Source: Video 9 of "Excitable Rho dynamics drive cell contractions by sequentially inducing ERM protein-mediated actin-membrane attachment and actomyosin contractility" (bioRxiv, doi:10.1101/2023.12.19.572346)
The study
The authors film single, sparsely plated human endothelial cells (HT-HUVEC, hTERT-immortalized umbilical vein cells) whose edges move out and in at random. They use fluorescent reporters to ask when and where the small GTPase Rho and its effectors are active during these shape changes.

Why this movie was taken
It is one of the example movies for the analysis of Rho activity over time and along the cell edge. One cell stably expresses the RhoB sensor, a FRET activity probe; no drug treatment is mentioned. Left panel ("Membrane"): probe localization in grey; the sensor is mainly at the plasma membrane. Right panel ("Rho sensor"): FRET/CFP ratio of the same cell, where a higher ratio means more Rho activity, scaled 0.7 to 1.3. No colour key is printed; blue is presumably low and yellow high. Background is masked black. Frames are 25 s apart, with a printed clock from 0 to 44 min. Scale bar 20 µm.

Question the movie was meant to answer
How is Rho activity distributed in the cell over time, and how, if at all, does it relate to movements of the cell edge?

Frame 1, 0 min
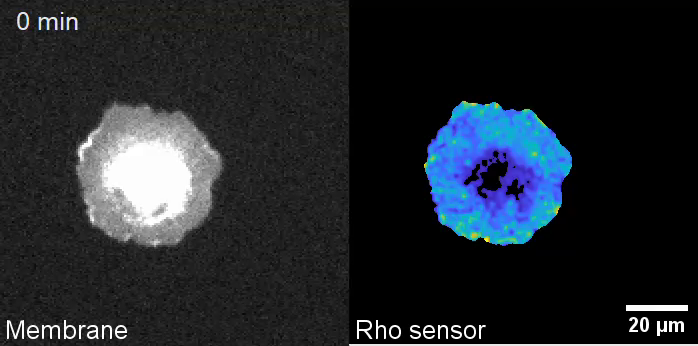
This is a single endothelial cell with no neighbours, so its edge moves on internal cues alone. In such cells, actin polymerization, largely driven by Rac and Arp2/3, pushes the membrane out, while GTP-loaded Rho acts through ROCK to activate myosin II, which pulls it in. Rho can also drive formins, which build actin, so its activity need not mean retraction alone. GEFs load Rho with GTP and GAPs switch it off; the membrane-anchored RhoB probe reads that balance, and the movie asks where it tips as the edge moves.

At the start the cell is spread, roughly round and about 45 µm across, with a thin lamella around a thick centre and no clear front or rear. Its outline is shallowly scalloped, and a bright strip of membrane along one flank is probably a ruffle or fold, where membrane is stacked. Rho activity is low to moderate across most of the lamella, with small higher patches scattered along the margin. The ratio is lowest over the bright perinuclear pool of probe, probably Golgi or endosomes (RhoB sensors also label vesicles in other endothelial cells, PMC4857094), and gaps in the ratio map there suggest it is unreliable. The thinnest edge pixels are also noisy, so these patches need to persist to count as Rho signalling. One frame cannot show which parts of the edge are advancing or retracting.

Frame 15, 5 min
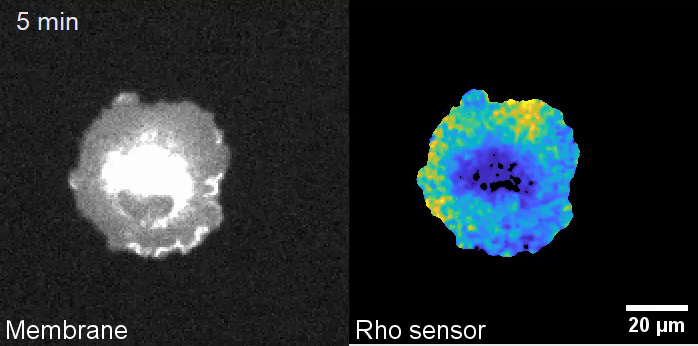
The cell has broken its symmetry: Rho activity, patchy at the start, has built into a broad arc along one flank and the neighbouring margin. The arc appeared at about 2-3 min and strengthened over several frames, so this is sustained signalling. The first isolated edge patches faded, as the earlier caution allowed.

One sector hints at an order of events. At about 2 min it pushed out a lobe while Rho there was very low. By 5 min the same sector holds the strongest Rho signal, and its edge has flattened and drawn back slightly. Rho rising after protrusion, then braking it through myosin, would fit, but one case cannot establish this. Along the rest of the arc, the edge has barely retracted despite high Rho.

Away from the arc, the margin has advanced a few micrometres and by 5 min shows bright folds, probably ruffles from Rac-driven actin where Rho stays low.

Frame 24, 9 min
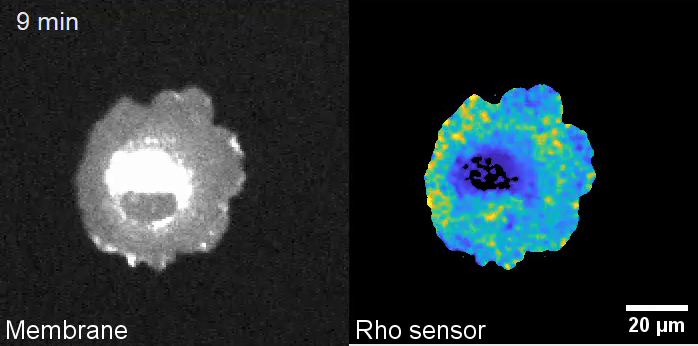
The cell is splitting into a Rho-high flank that slowly draws in and Rho-low margins that push out. The lasting part of the arc stays active along one flank, and its edge, which had barely moved by 5 min, has now crept inward by about 2 µm. The opposite margin has advanced by roughly 5 µm, so the cell is shifting away from its Rho-rich side.

The sector with the strongest Rho at 5 min shows the reverse switch. Its signal fades within about a minute, folds appear at the edge by 6-8 min as Rho reaches its lowest there, and rounded lobes then extend by 9 min. Local loss of active Rho, perhaps through a GAP, may release myosin tension so that Rac-driven actin can push. Beside it, Rho lingers in a notch that stays drawn in, and a small lobe with low Rho at 5 min gains Rho and flattens.

Behind the advancing lobes, Rho rises in a patchy inner band, perhaps where lamellar myosin is assembling.

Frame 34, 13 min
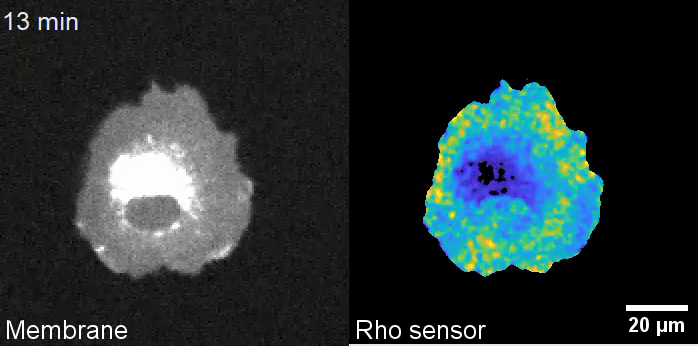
Active Rho is now passing between sectors of the margin, so the cell reshapes without settling on one front and one rear. The original flank keeps its signal, most steadily in its upper stretch, and creeps in another micrometre or two.

On the upper side opposite that flank, the patchy band behind the Rho-low lobes strengthens by 11 min and reaches the edge by 12 min. The margin there stops advancing, indents slightly and leaves pointed projections. This supports Rho following protrusion and, probably through myosin, ending it.

The lower margin on the same side switches the other way: a strip of active Rho at 12 min gives way by 13 min to a broad Rho-low lobe that has advanced about 5 µm. Falling Rho again accompanies renewed extension.

The rule is not strict. A narrow tongue on the bottom margin lengthened at 11-12 min while holding patches of active Rho, then shortened, perhaps reflecting formin-driven actin or delayed contraction.

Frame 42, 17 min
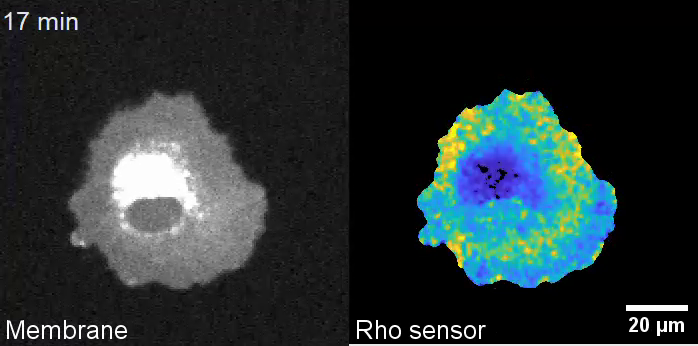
The cell's working axis has rotated: Rho activity now concentrates in two upper flanks, while most of the lower margin pushes out. On the upper side opposite the original flank, the patches strengthen and spread to the edge by about 14 min. That edge then draws in 2-3 µm and straightens, and the neighbouring pointed projections shorten, so Rho now accompanies outright retraction, probably through myosin.

The original flank splits. Its upper stretch grows more active yet barely moves, perhaps because adhesions resist contraction. Its lower stretch loses Rho by 14 min and extends small lobes. Below them, a notch deepens as active Rho gathers at its edge.

The Rho-low lower lobe folds at its rim and advances another 5 µm, then slows near 16-17 min as its lowest-Rho zone shrinks. The bottom margin, Rho-rich at 14 min, loses signal at the edge and advances 4-6 µm. Active Rho persists as an inner arc behind both, supporting a separate lamellar pool.

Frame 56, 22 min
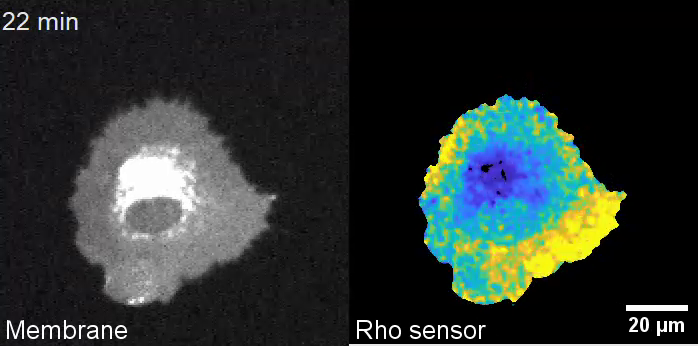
The cell now concentrates its strongest Rho activity in one large domain, and the lobe that had been protruding there becomes its main contractile flank. The lobe had only slowed: it advances about another 5 µm by 19-20 min, while active Rho builds from the inner lamellar arc behind its still lower-Rho tip. Rho then spreads outward, reaches the edge by 19-20 min and tops the display scale, so its true peak is hidden. The tip turns ragged, and the once-convex margin below it draws in by 3-5 µm and straightens, probably through ROCK and myosin. A pointed corner remains, perhaps held by an adhesion. This is the clearest case yet of Rho rising in the lamella before the edge retracts.

Next to it, the bottom margin stays low in Rho until about 20 min, ruffles and extends about 6 µm. Patchy Rho enters this lobe by 22 min without yet reversing it. The two upper flanks keep most of their signal, which weakens mainly near the top between them. The new domain therefore adds to the existing activity instead of replacing it.

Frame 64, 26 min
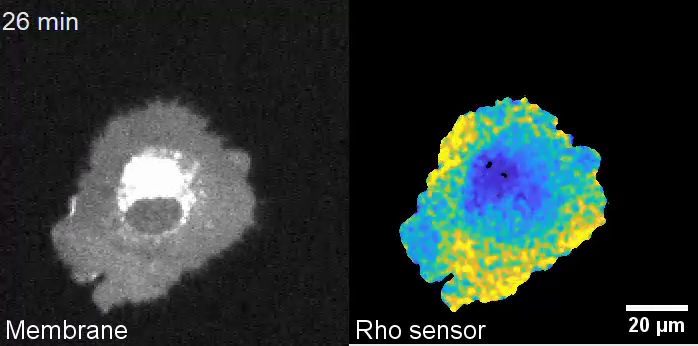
Active Rho is sweeping round from the large contractile flank into the neighbouring bottom lobe, and protrusion moves ahead of it into the next Rho-low margin. In the flank the lamella loses Rho first, leaving an active strip along the edge. The pointed corner, the suspected adhesion site, gives way by about 24 min and draws in roughly 6 µm, so contraction continues as the signal recedes.

The bottom lobe, entered by patchy Rho at 22 min, now fills with it. The side facing the flank pulls in 2-3 µm and straightens, while its far tip, lower in Rho until about 25 min, still extends. This again places Rho after protrusion. Beyond that tip, the lower-side margin, low in Rho from about 23 min, advances about 8 µm; a cleft separates it from the bottom lobe.

On the upper side that retracted around 17 min, Rho drops by 24 min as a second lobe emerges, folds and extends about 5 µm. Between the two protrusions, the original flank gains Rho and draws in slightly. Local Rho loss probably releases the advancing edges for Rac-driven actin growth.

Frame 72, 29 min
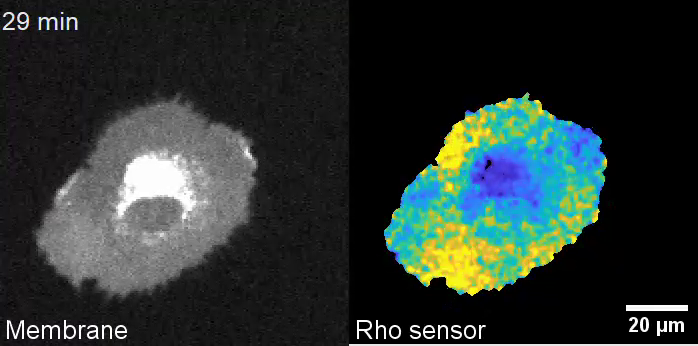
Active Rho continues its sweep round the margin, trailing a moving zone of protrusion: it fades in the large contractile flank, focuses in the bottom lobe and begins to invade the next protrusion. The bottom lobe's far tip, still extending as Rho reached it near 25 min, fills to saturation by 27 min and draws in 5-6 µm by 29 min, completing protrusion, Rho rise and retraction, probably through myosin.

The neighbouring lower-side lobe, still Rho-low at 26 min, closes the cleft by about 27 min and pushes out another 5 µm. Rho then enters from the bottom side, and a small notch forms where it reaches the edge. The lobe's rim stays lower in Rho, and folds appear along its upper part, suggesting continued actin-driven ruffling there, on the side toward the original flank.

The upper lobe opposite extends about 6 µm along its end nearer the top as its Rho falls further, so this second protrusion zone is moving the opposite way round the cell. Between the two, the original flank's upper stretch stays saturated yet barely moves, so high Rho does not by itself set retraction speed; adhesion may matter.

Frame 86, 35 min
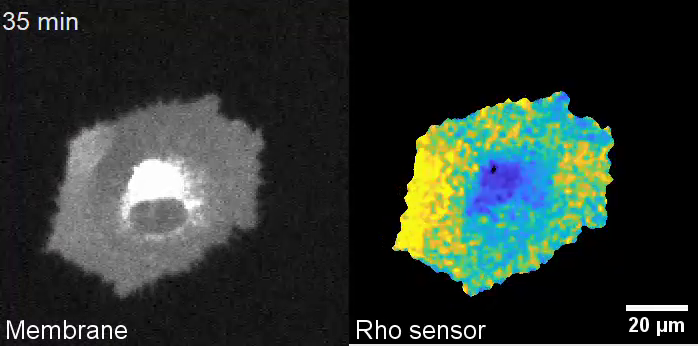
The protrusion zone reaches the original flank and ends its long stillness, while the Rho domain follows one sector behind. Rho leaves the bottom lobe, takes over the lower-side lobe and by 34-35 min saturates most of the adjoining flank. The lower-side lobe still extends slightly at its tip as Rho fills it at 31-32 min. Its underside then draws in 4-5 µm and straightens, and its tip retracts about 5 µm but stays pointed, probably through myosin pulling between adhesions.

Above it, a Rho-low lobe fills the notch beside the original flank from 30-31 min and advances roughly 8 µm. From about 32 min the flank's upper stretch, Rho-rich and nearly still until now, loses part of its signal and advances about 6 µm as well. Advance continues at 32-34 min while patchy Rho enters behind the rim, so activation overlaps late protrusion. The lobe's brighter membrane suggests thickened or folded lamella.

The opposite upper lobe ruffles and advances 3-4 µm while Rho is low, then spreads up to 8 µm at its end toward the top. As patches build behind its older rim by 34-35 min, that edge turns ragged and indents. The bottom loses Rho without yet re-extending, so Rho loss alone may not trigger protrusion.

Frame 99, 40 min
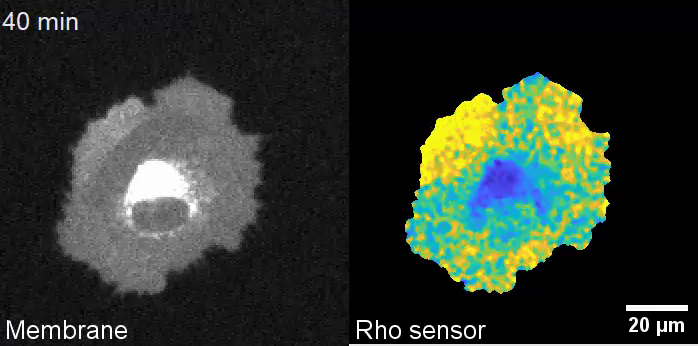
The two protrusion zones now close in on the top of the cell from opposite sides, with active Rho trailing each. Between 36 and 40 min Rho drains from the lower part of the saturated flank and concentrates in the brighter-membrane lobe above. That lobe's saturated margin has stopped moving. Only its upper rim, ahead of the saturated zone and intermediate in Rho, still slides 4-5 µm outward and toward the top, stopping by about 40 min as strong Rho catches up. The overlap of protrusion and Rho thus covers the rise of the signal, not its peak. At 35 min saturation also covered membrane that was not brighter, so thickness alone does not explain the ratio.

Below, the lower-side tip draws in 3-5 µm and rounds off as Rho falls, so contraction outlasts the Rho peak here.

Opposite, the Rho-low corner swells into lobes and advances about 8 µm toward the top before patches fill it by 40 min. Behind it, Rho builds from about 38 min around a transient spike that then shortens, and the edge indents. The bottom margin re-extends 3-4 µm in part despite patchy Rho, several minutes after its signal fell.

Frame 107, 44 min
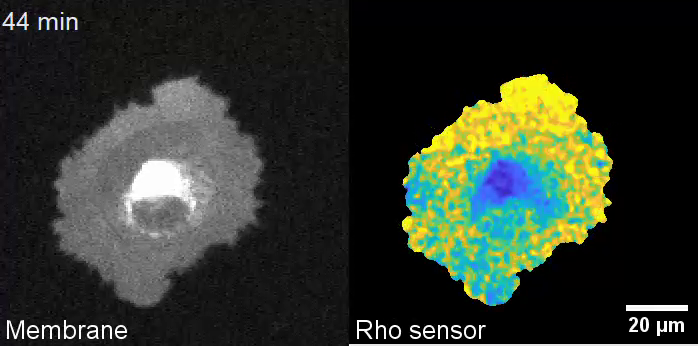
The two protrusion zones meet at the notch between the brighter lobe and the top lobe at about 41 min, and neither is seen to continue past it. The top lobe makes a last advance into the notch, and by 42-43 min both sides stop. The brighter lobe, already still when saturated at 40 min, now retracts: its rim draws in 3-4 µm and straightens from about 41 min, which favours contraction lagging activation. Its brighter membrane fades, and active Rho thins to a strip near the edge, so contraction again continues as Rho declines.

Just below, Rho leaves the flank by 43-44 min, and that margin advances about 5 µm. The bottom lobe's tip also loses Rho by 42 min, folds briefly and extends roughly 4 µm, consistent with actin growth freed from myosin tension.

The top lobe fills with active Rho mainly from its far side, where signal had trailed the second protrusion, and merges with the main domain by 43 min without clear retraction yet. Since 22 min the main domain has travelled nearly two-thirds of the way round the cell, at roughly 5 µm/min along the edge. Overall, Rho rises in late protrusion, the edge usually stops within about a minute of the half-rise, and retraction follows with a variable delay. This timing is correlative, since neither myosin nor Rac is imaged.

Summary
This isolated endothelial cell reshapes itself by switching sectors of its margin between extension, probably driven by Rac and actin, and retraction, probably driven by Rho, ROCK and myosin II. Only Rho activity and shape are imaged.

At 0 min the cell is round, with low Rho activity. By 5 min a Rho-rich arc forms along one flank, which creeps inward while Rho-low margins advance (9 min). Active sectors shift between 13 and 17 min. At about 19-22 min Rho spreads outward from the lamella into a large lobe, which stops advancing and straightens as it retracts. Irregular switching then gives way to travelling waves. A zone of protrusion runs round the margin from the bottom lobe through the lower side and the original flank toward the top, and the strongest Rho domain and then retraction follow it: bottom lobe (27-29 min), lower-side lobe and adjoining flank (31-35 min), the lobe above (36-41 min). A second, slower protrusion starts near 24 min on the opposite upper side and moves the other way, trailed late by Rho. The two meet at the top at about 41 min and stop. Meanwhile the cell spreads from about 45 to roughly 65-70 µm across.

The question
Largely answered for this cell. Rho activity is patchy at first, then gathers into broad, moving domains several micrometres deep, reaching from the edge into the lamella. Protruding edges usually carry low Rho; Rho rises in late protrusion, the edge usually stops within about a minute of the half-rise, and retraction follows, often continuing as Rho declines. After 17 min, edges retracting faster than 0.75 µm/min had a median ratio near 1.24, those advancing as fast about 1.04, and very few fast-advancing edges were near saturation.

The coupling is loose in amplitude. The original flank stays highly active yet barely moves from 17 to about 31 min, and the bottom margin re-extends minutes after losing Rho. One cell, a saturated display and no perturbation leave causality and exact delays unresolved.

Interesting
1. The main protrusion zone travels at about 4-5 µm/min and the Rho domain behind it at 5-6 µm/min, the latter nearly two-thirds of the way round from 22 to 44 min. The opposing protrusion moves at about 2 µm/min, and neither is seen to pass the other after they meet, as expected of excitable waves. In other cells, Rho amplifies itself through GEF-H1 and is shut down later through myosin (PMC7710677), and in nocodazole-treated endothelial cells, zones of RhoB activity migrate ahead of contraction (PMC4857094). Contraction triggering its neighbour is an alternative. The movement is clear; its mechanism and generality are not, and only about 3 min follow the meeting. Test with edge kymographs from many cells, ROCK or myosin inhibition, and local optogenetic Rho activation.

2. The bright perinuclear pool, probably Golgi or endosomes, stays on the same side of the nucleus from 13 to 44 min while the Rho domain circles. Edge signalling may therefore run independently of the internal polarity axis. Moderately sure; test with Golgi and centrosome markers.

3. Rho activity rises across much of the lamella (median ratio about 0.9 to 1.2) as the cell spreads, with projected area doubling. Growing adhesions or tension might recruit GEFs. Two other RhoB-sensor cells of the study, whose area did not grow, show no such rise over an hour, nor does a Cdc42-probe cell that doubled its area, so a general bleaching drift is less likely, though different exposure is not excluded. Test with a binding-dead sensor, varied illumination, and cells imaged after spreading finishes.

